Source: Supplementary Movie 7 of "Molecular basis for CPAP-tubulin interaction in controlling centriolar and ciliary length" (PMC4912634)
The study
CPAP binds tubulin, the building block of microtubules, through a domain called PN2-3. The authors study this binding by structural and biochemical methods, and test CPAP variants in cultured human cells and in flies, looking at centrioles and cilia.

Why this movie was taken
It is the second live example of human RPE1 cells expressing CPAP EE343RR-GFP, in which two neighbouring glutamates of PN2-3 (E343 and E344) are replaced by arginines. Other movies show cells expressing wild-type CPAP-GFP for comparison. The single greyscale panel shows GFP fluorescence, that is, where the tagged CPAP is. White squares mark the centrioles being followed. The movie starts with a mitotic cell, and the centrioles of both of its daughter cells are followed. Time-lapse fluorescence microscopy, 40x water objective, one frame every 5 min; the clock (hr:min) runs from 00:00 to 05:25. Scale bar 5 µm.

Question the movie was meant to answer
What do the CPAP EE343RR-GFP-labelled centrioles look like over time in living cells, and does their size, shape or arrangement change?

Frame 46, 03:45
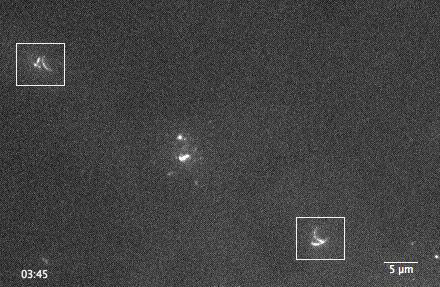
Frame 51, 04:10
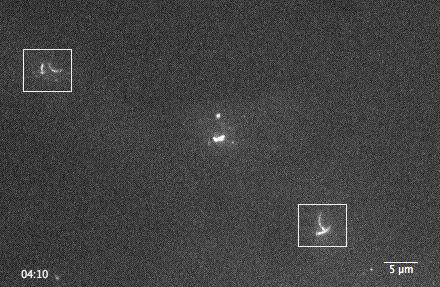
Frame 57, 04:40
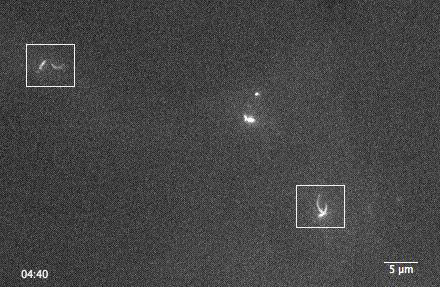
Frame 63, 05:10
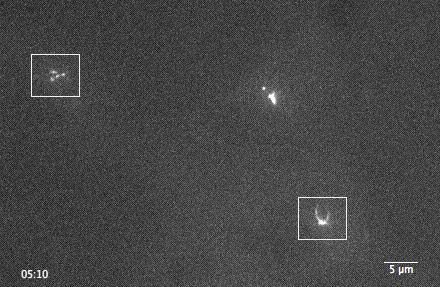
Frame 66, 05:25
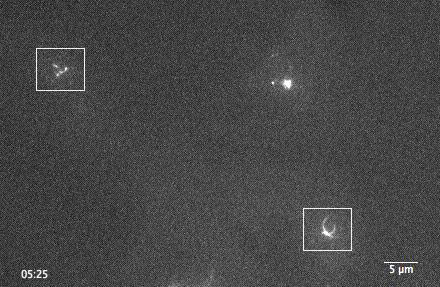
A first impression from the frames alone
Both elongated CPAP bodies turn from continuous to beaded within about 10 minutes, while the sister's structure stays continuous. Seen: at 04:55 the rod and the dim filament are still mostly continuous. By 05:05 both appear as spots, and a group of about four spots persists and rearranges to 05:25. Over the same interval the second daughter keeps a continuous U or C, so a field-wide focus or exposure change is unlikely. The near-simultaneous change in two separate bodies is not explained by the background. Inference: overlong centrioles may be breaking or losing wall microtubules, or CPAP may be moving to their ends. In established work, excess CPAP gives overlong centrioles that are thought to fragment, so seeing this live would matter. A local tilt or focus change affecting both bodies remains possible because they lie close together.

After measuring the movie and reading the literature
Overlong centrioles turn spotty late in movie
In one daughter cell of one movie, a thin overlong centriole comes to look like a shorter line with two bright ends while a neighbouring, already notched rod comes apart, and the movie cannot tell a real change from a curled filament seen edge-on.

The deciding tests, depth and wall continuity, cannot be run on this movie, so the cause stays open. What is seen is one filament in one of two followed daughters, over six frames.

This daughter holds a bright rod and a dimmer, curved filament. From frame 61 (05:00) the filament looks like a short line with two bright ends. With hand-picked ends, its valley-to-peak ratio is 0.76-1.00 in 18 of 18 earlier frames and 0.49-0.62 in 6 of 6 later ones. Two results weaken this. Jittering the ends keeps the medians apart but makes some ranges overlap, and the sister's arm also gives low ratios in 3 of 12 frames, because its path runs across a junction with another body. The change is visible by eye, but its depth is uncertain. It is not a clean break: a bridge remains where two isolated spots would leave almost nothing.

The rod was notched in many frames before, 0.64 at 03:40, though not in all (0.94-0.95 at frames 56 and 57). What is late is its parts moving apart, with ratios of 0.34-0.65. So the claim that two continuous bodies bead together is not supported. The authors' caption already says that separation is visible at the end of this movie.

Why the bright ends? The filament was getting shorter in projection for over an hour. Its light also fell during that time, then stayed steady across the step. A strongly curled filament seen edge-on reproduces the late appearance, but needs about 210-240 degrees of curl in a 2.4 µm arc. The filament was fitted at up to 149 degrees, with a median of 82. Geometry is therefore possible, not shown. A true shift of CPAP to the ends fits about as well. I give geometry 45%, redistribution 27%, breakage 12%, procentrioles 8% and artefact 8%.

It is seen in neither the sister nor the one other mutant movie. Wild-type centrioles are too short to test it and often look spotty anyway.

The paper reports separation and says the long centrioles persist; it does not report bright ends, beading or the shorter projected length. The nearest paper opened, PMC5871873, shows breaks, fragments and ectopic procentrioles in fixed cells with overlong centrioles. What is left as new is a single unexplained appearance, worth a z-stack with a wall marker but not a claim of live fragmentation.

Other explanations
1. CPAP gathers at both ends of a truly shortening filament, about 27%. For: abrupt, lasts to the end, steady flux at the step; 40% line plus 60% end spots gives 0.50. Against: foreshortening predicts the same; no wall marker.
2. Breakage into fragments, about 12%. For: rod gap down to 0.34 and pieces move apart; CPAP-lengthened centrioles fragment in fixed cells. Against: the filament keeps a bridge at about half peak, where two isolated spots would leave 0.02; the rod was already two-part at 03:40.
3. New procentrioles, about 8%. For: ectopic ones are known on overlong centrioles. Against: about 5 h after division is early for S phase; spots mark the ends; no added signal.
4. Measurement or imaging artefact, about 8%, raised because the sister also gave dips and jitter widens the ranges. Against: visible by eye in consecutive frames, background and focus steady.

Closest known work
PMC5871873, opened by passages, nearest: CPAP overexpression lengthens centrioles, then length falls and number rises; SIM and EM show breaks, fragments and ectopic procentrioles. Same: overlong CPAP-driven centrioles. Differs: fixed cells, other lines; no live break in the passages read.
PMC4912634 (source, opened): live elongation and separation of the same mutant.
PMC11756378 (abstract opening only): CPAP and CP110 at microtubule plus ends in vitro.
PMC11896610, PMC5653238 (abstract openings only): unstable centrioles without delta/epsilon tubulin.
Left as new: only the end-bright, shorter look of one filament, cause unknown.

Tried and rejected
Peak counting: uninformative, 3-4 peaks already in most frames from 43. Simulated noisy line: dips up to 37 by unsmoothed maximum projection, so that measure was not used. Sister-arm control: failed as a clean negative in 3 of 12 frames because paths cross a junction. Field-wide defocus: not supported. Simultaneous beading of both bodies: not supported. Full severing of the filament: not supported. My earlier wording that light was conserved during the whole shortening, and that the paper did not report the end of this movie, were wrong and are corrected. Seven searches found no live fragmentation report in the open literature.

